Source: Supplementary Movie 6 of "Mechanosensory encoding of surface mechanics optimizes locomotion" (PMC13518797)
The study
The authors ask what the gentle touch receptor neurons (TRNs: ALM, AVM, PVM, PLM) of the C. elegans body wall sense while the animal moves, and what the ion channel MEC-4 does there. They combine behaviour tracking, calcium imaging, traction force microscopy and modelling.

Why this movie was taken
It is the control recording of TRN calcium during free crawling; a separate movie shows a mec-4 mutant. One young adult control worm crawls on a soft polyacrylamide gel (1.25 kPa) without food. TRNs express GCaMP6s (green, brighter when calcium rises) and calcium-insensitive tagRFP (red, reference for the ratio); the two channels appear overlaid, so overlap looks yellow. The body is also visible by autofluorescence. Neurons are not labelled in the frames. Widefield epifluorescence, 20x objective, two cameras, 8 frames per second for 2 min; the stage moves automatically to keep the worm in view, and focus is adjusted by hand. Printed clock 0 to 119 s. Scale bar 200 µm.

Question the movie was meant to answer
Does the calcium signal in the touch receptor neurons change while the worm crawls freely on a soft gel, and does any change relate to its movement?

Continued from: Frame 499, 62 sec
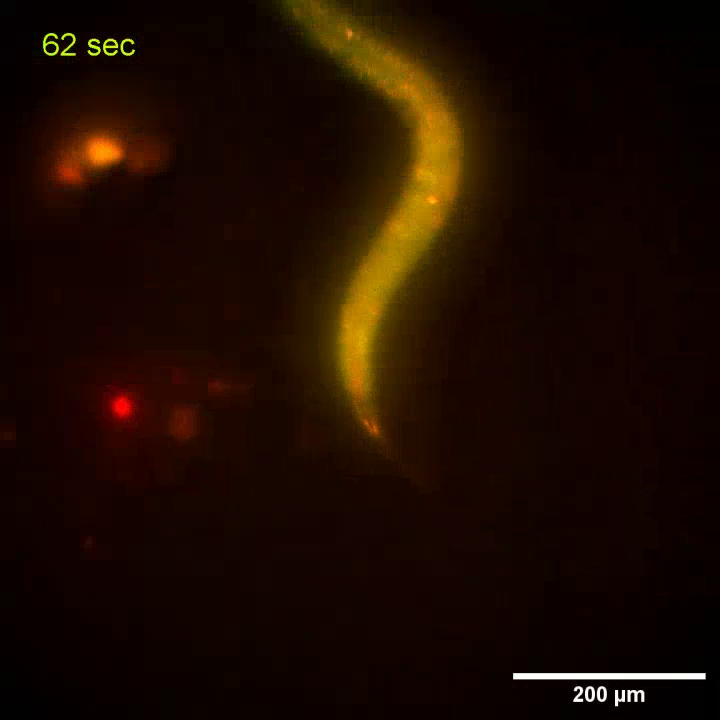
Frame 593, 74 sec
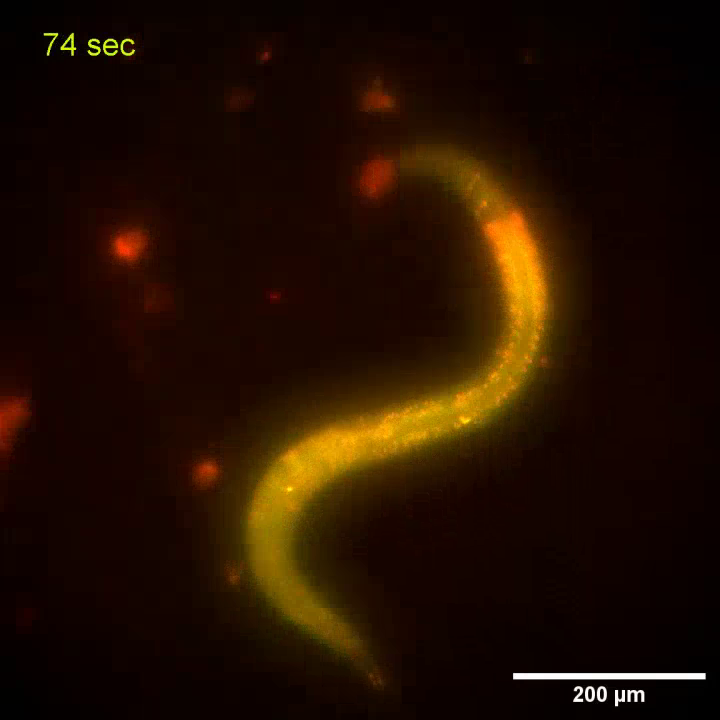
The worm makes a second reversal. It crawls forward at about 0.065 mm/s until 70 s, barely advances between 70 and 72 s in an almost unchanged posture, then backs up at about 0.2 mm/s. Against gel specks, the PVM candidate and the tail have each returned more than 200 µm along the track by 74 s, bringing the head back into view. The backward motor circuit has probably taken over. Nothing visible establishes a trigger, so a spontaneous off-food reversal is plausible.

The ALM/AVM candidate reappears compact and GCaMP6s-rich, on the outer flank where the anterior bend straightens. It was mostly out of view beforehand, so a reversal-linked rise cannot be judged. The PVM candidate, still near mid-width, is tagRFP-rich up to about 72 s, blurs as the worm starts backing, and looks more GCaMP6s-rich once sharp again. It has also moved into the bright centre of view, where its tagRFP is clipped, so this shift alone is not evidence of calcium entry; modest entry during backing remains possible. The PLM candidates stay tagRFP-rich through forward tail bends and are merely dimmer at 74 s.

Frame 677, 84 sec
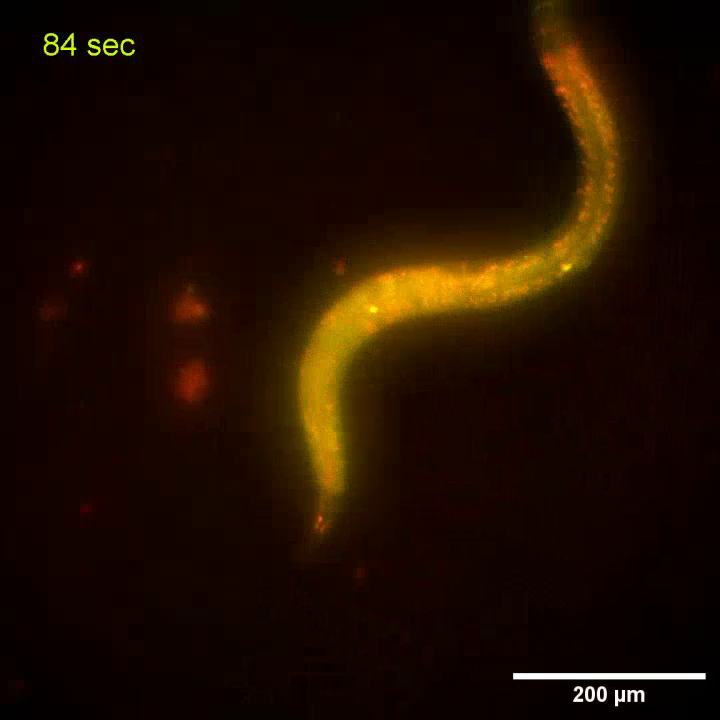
The worm ends its second reversal with a tight loop that it then undoes. After 74 s its head curls onto its own mid-body while its tail creeps forward about 80 µm. From about 75.3 s it backs up again, the tail by roughly 110 µm, which uncoils the loop. Its head then swings to the opposite side and it runs forward, gaining 0.08–0.09 mm/s along the track, until it stalls at about 83 s. It backs up once more from about 84 s, the PVM candidate by roughly 100 µm. Its forward, backward and turning circuits are therefore probably switching spontaneously, as worms do off food.

The PVM candidate stays GCaMP6s-rich through forward crawling at 77–81 s and backing at 84 s. At 82–83 s it swings far enough from the centre of view for a fair comparison with 54–70 s. In similar light and with similar tagRFP, its GCaMP6s is now about half again as strong. Calcium has therefore probably risen in this soma, since focus should change both markers. The rise lasts through forward and backward crawling, so it is not locked to direction. The ALM/AVM candidate rides the outer flank of the loop and is GCaMP6s-rich at 77 s and on an outer flank at 84 s, again without following strain. The PLM candidates remain tagRFP-rich even when sharply resolved at 82–84 s, making defocus alone a poor explanation for their low ratio.

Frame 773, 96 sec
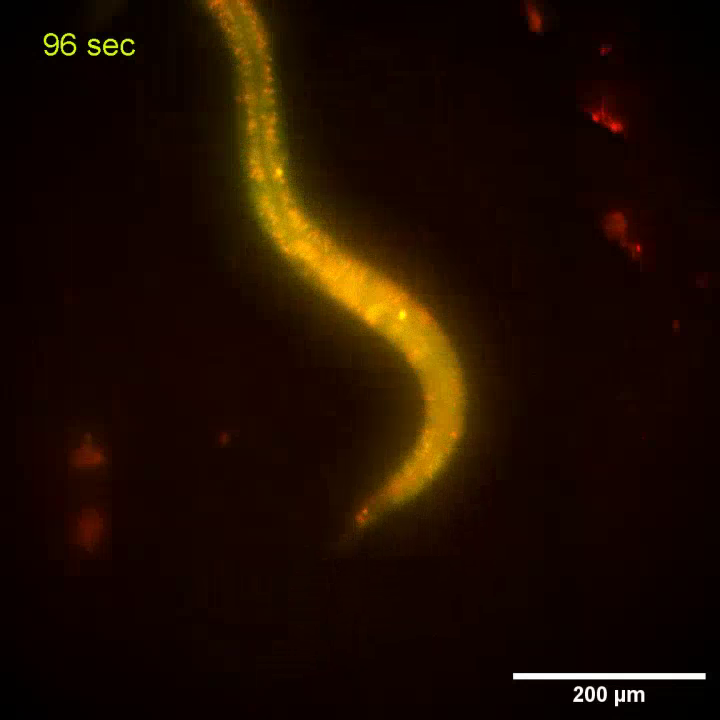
The worm begins another omega-like turn but backs out of it. By 86 s it is moving forward again, having advanced over 100 µm past gel specks, with its head curled onto the mid-body. By 88 s the PVM candidate and tail have each retreated, by up to about 200 µm, uncoiling the loop. It crawls forward for about a second, then reverses again between 90 and 91.5 s by roughly 100 µm. Another deep head bend to the same side then steers it into a forward run at about 0.085 mm/s from 92 s. Forward, backward and turning circuits probably compete here.

With the head in view, thin GCaMP6s-bearing processes near the probable nerve ring fit ALM/AVM branches. The ALM/AVM soma goes from the loop's outer flank to the inside of a bend. It is strongly GCaMP6s-rich there at 90 s and in the straighter stretch at 92 s, then about 15% weaker by 96 s. Stretch therefore still does not explain its signal. The PVM candidate keeps the raised GCaMP6s level it had at 82–84 s and declines only slightly by 96 s. Both somas are thus GCaMP6s-rich together during this stretch of repeated reversals and turns. A shared, slow calcium rise is possible, though tagRFP is clipped for much of it and focus may contribute. PLM candidates stay tagRFP-rich.

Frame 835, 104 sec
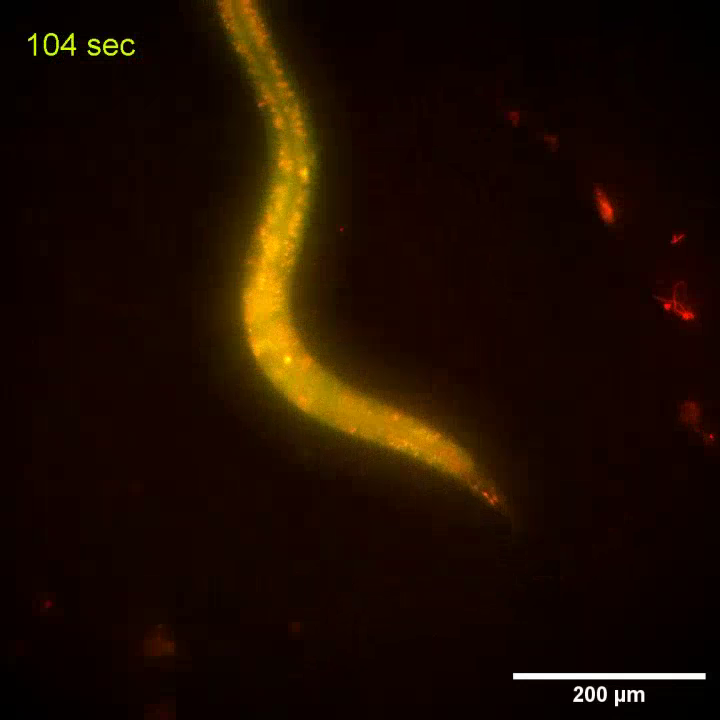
The worm makes another short reversal and restarts forward movement from the head. It crawls forward until about 99 s, but by 100 s the PVM candidate has shifted about 140 µm and the tail about 100 µm rearward past gel specks. Between 100 and 101 s the tail barely moves while the anterior gut advances about 60 µm and the head swings to a new side, so the forward circuit has probably re-engaged. A deep anterior bend then steers the worm without an omega turn. By 104 s that bend has slid tailward by about 100 µm, so the worm probably slips on the gel.

The ALM/AVM candidate is GCaMP6s-rich on an outer flank at 100 s, distinct inside the deep bend at 103 s, then dimmer on the next outer flank at 104 s. Its signal again does not follow stretch. This reversal brings no rise: its GCaMP6s is about a quarter below the level of 84–95 s by 100–104 s, in comparable light. The PVM candidate also declines, by roughly a quarter from 96 to 104 s in comparable light. The two somas therefore fade together as the worm settles, which would fit falling calcium, though focus could contribute and clipped tagRFP leaves the ratio uncertain. The PLM candidates stay tagRFP-rich.

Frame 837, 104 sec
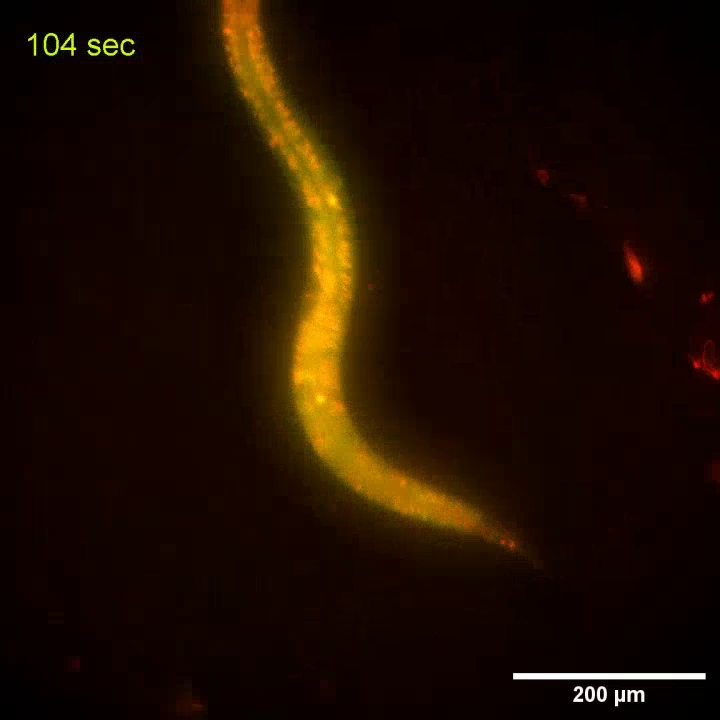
The worm continues its forward run, but its grip on the gel is incomplete. In under a second the PVM candidate and tail advance about 15–20 µm past the gel specks and the anterior body nearly 30 µm, while both bends shift tailward by a similar amount. Motor-driven waves therefore still produce thrust, but the body probably slips, extending the slip noted up to 104 s. The posterior bend also moves sideways as it opens slightly.

The bend crest passes the ALM/AVM candidate, which remains on the outer flank and approaches the straighter stretch ahead, where stretch should ease. Its soma is somewhat brighter and still yellow, so the dimming just before was brief. Focus or nearby gut granules explain this as well as calcium entry would. The PVM candidate stays near mid-width with a similar GCaMP6s-to-tagRFP appearance, and the PLM candidates remain tagRFP-rich, so slipping brings no visible calcium transient.

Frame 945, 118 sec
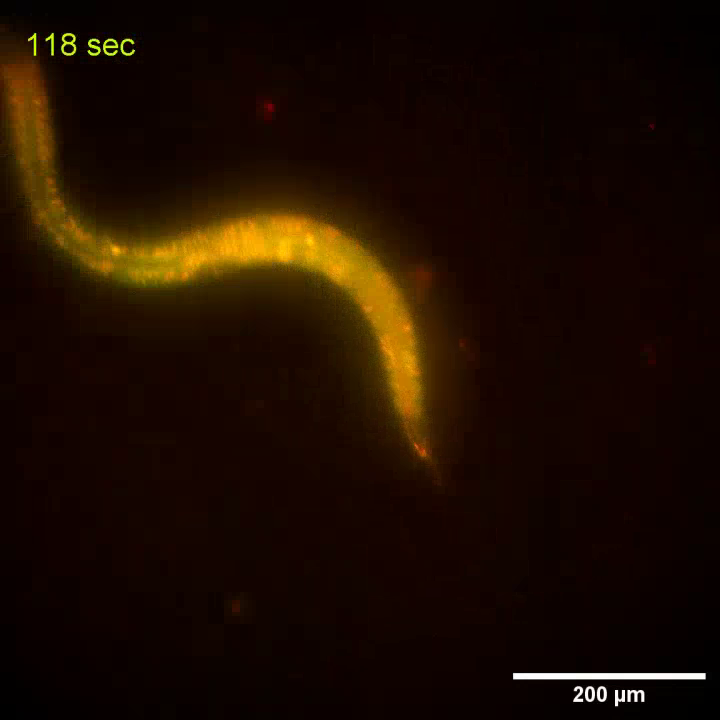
The worm sustains forward crawling to nearly the end of the recording, with no reversal evident. Its PVM candidate advances at about 0.08 mm/s past gel specks until 109 s, slows to roughly 0.05 mm/s between 113 and 115 s while the anterior body hooks sharply, then recovers to nearly 0.08 mm/s. The forward circuit probably stays engaged while a deep head bend briefly costs thrust.

The PVM candidate finishes its decline and does not recover. At 109–112 s, off the bright centre of view, it is plainly tagRFP-rich: its ratio is back to that of 54–70 s and well below that of 82–83 s, at similar brightness and tagRFP. Its soma calcium has therefore probably returned to a low level during steady crawling. By 118 s it stands out less, but the brighter gut around it could explain that. The ALM/AVM candidate is indistinct on the outer flank at 113 s and clear inside a bend at 115 and 118 s, yet it was clear on an outer flank at 104 s, so focus fits better than strain. Its ratio to tagRFP stays low and steady. The PLM candidates stay tagRFP-rich.

Across this run, no somatic calcium transient visibly locks to bending. Smaller MEC-4-dependent signals would need measured ratios.

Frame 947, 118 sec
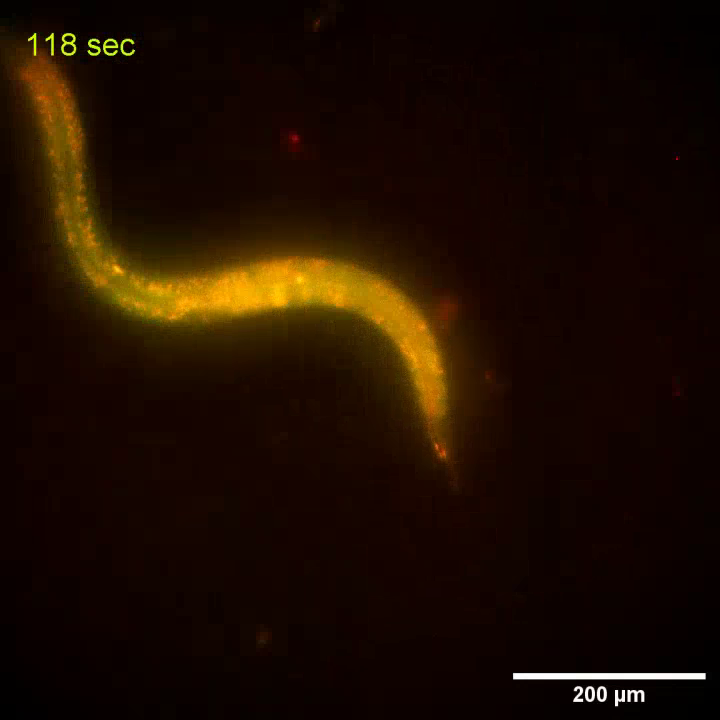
The worm ends the recording still crawling forward, with its forward motor circuit probably engaged. In under a second the PVM candidate advances about 35–40 µm past the gel specks, and the tail about 35 µm, while the bends stay nearly fixed apart from a small sideways shift. The body therefore threads through its own track with little slip, in contrast to the slipping around 104 s, and thrust against the soft gel is probably efficient here.

The ALM/AVM candidate remains inside the anterior bend, so its side is probably still compressed, and its soma stays compact and yellow with no clear change. The PVM candidate moves closer to the crest of the posterior bend but only slightly toward the outer side of mid-width. It stands out a little more clearly, which focus or dimmer gut around it could explain. The PLM candidates are again resolved as a pair and remain tagRFP-rich. No neuron shows a visible calcium transient in this step.

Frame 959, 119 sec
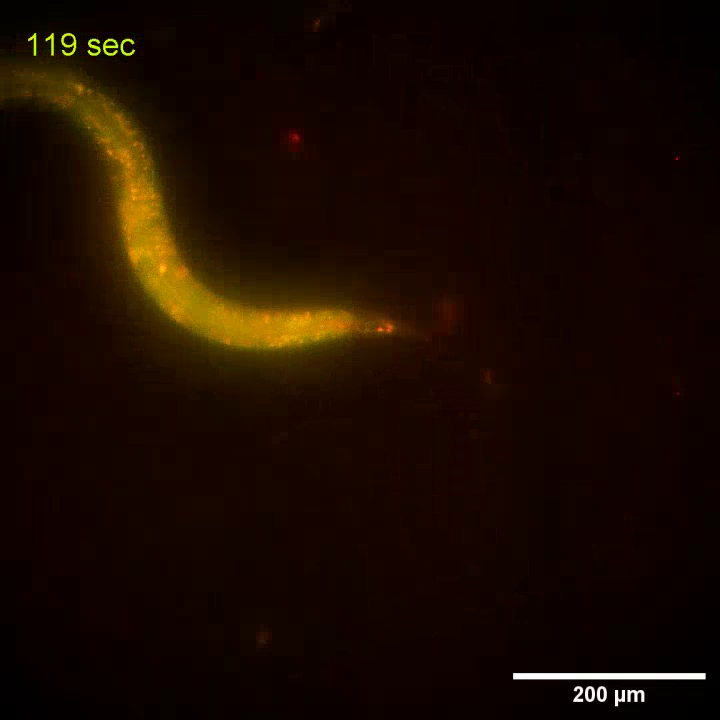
The worm finishes the recording in a brisker forward run. In about 1.5 s the PVM candidate travels roughly 180 µm past the gel specks, near 0.12 mm/s against 0.08 mm/s earlier, with the faster half first. The bend behind mid-body meanwhile drifts tailward by perhaps 90 µm and the last tail bend runs out as the tail swings straight. The body therefore probably slips again, unlike in the step just before, so the extra speed comes from faster waves rather than better grip.

The ALM/AVM candidate leaves the inside of one bend, crosses the straight stretch and ends on the next outer flank, so compression probably gives way to stretch. It becomes dimmer as it approaches the weakly lit edge of view, while its GCaMP6s relative to tagRFP hardly changes. The dimming is therefore probably not a calcium fall, and the absence of a rise again argues against a large stretch-locked signal. The PVM candidate passes through the opposite bend near mid-width, little changed while the gut dims around it. The paired PLM candidates stay tagRFP-rich, so faster crawling brings no visible somatic transient.

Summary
Touch receptor neurons are fixed along the body wall, so the worm's muscles strain them whenever it bends. MEC-4, their mechanotransduction channel, could convert that strain into calcium entry, reported by GCaMP6s relative to tagRFP. The worm first crawled forward (0–39 s), passing tailward bends every 2–3.5 s that alternately placed the ALM/AVM candidate on the inside and outside of bends. It reversed at about 40–44 s, made an omega-type turn at about 45 s and escaped at up to 0.2 mm/s, slowing by 62 s. Further reversals began around 72, 75, 84, 87, 90 and 99 s, with the head looping onto the body and backing out again at about 75 and 86–88 s. It ended crawling forward. No external trigger was visible, so these switches were probably spontaneous off-food behaviour. The ALM/AVM candidate stayed on the same side of the body whenever seen, suggesting little roll. It rode the outer flank of every loop; since such turns are usually ventral (PMC3614513), it is probably dorsal and more likely ALM. The PVM candidate stayed near mid-width, where strain is probably low.

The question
The movie answers this only partly. TRN cell bodies can be followed during free crawling, and no somatic signal consistently followed bending: the ALM/AVM candidate showed no repeatable relation to curvature and no rise during prolonged probable stretch in the omega turn (44–46 s). Somatic GCaMP6s did change slowly, over tens of seconds. In comparable light, ALM/AVM fell by about 40% from 18 to 33 s, was strong again at 84–95 s during repeated reversals and turns, and faded as steady crawling returned. PVM followed a similar late course, with about half again as much GCaMP6s at 82–83 s as at 54–70 or 109–112 s despite similar tagRFP. These changes suggest a link to behavioural state, not to each bend or direction, but one worm cannot establish it. Much of the apparent ratio is unreliable: tagRFP is clipped on the display near the bright centre of view, light falls toward the edge, and focus is manual. This movie alone cannot show MEC-4 dependence, and a rough comparison of compact spots with the *mec-4* mutant recording was inconclusive.

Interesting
1. PLM candidates lost about half their GCaMP6s relative to tagRFP in the first 17 s, then stayed tagRFP-rich, while ALM/AVM and PVM kept their signal over that time. The drop is fairly certain, its cause is not: falling calcium, bleaching or gut light are possible. Background-subtracted ratios, and worms carrying calcium-insensitive GFP with tagRFP, would test this.

2. PVM and ALM/AVM were GCaMP6s-rich together during the turn-filled period (about 75–100 s), far slower than bending. This could reflect slow integration of mechanical input or behavioural state. I am moderately sure of the PVM change, less so of ALM/AVM, where focus and clipping interfere. Unclipped ratio imaging aligned to behaviour, with *mec-4* mutants, would test it.

3. Grip on the gel varied: bends stayed nearly fixed around 62 and 118 s but drifted tailward near 104 and 119 s. Slip could change the shear reaching TRNs independently of bending. I am moderately sure of the slip, but not of any sensory effect. Simultaneous traction mapping and calcium ratios on gels of different stiffness or friction could separate the two.

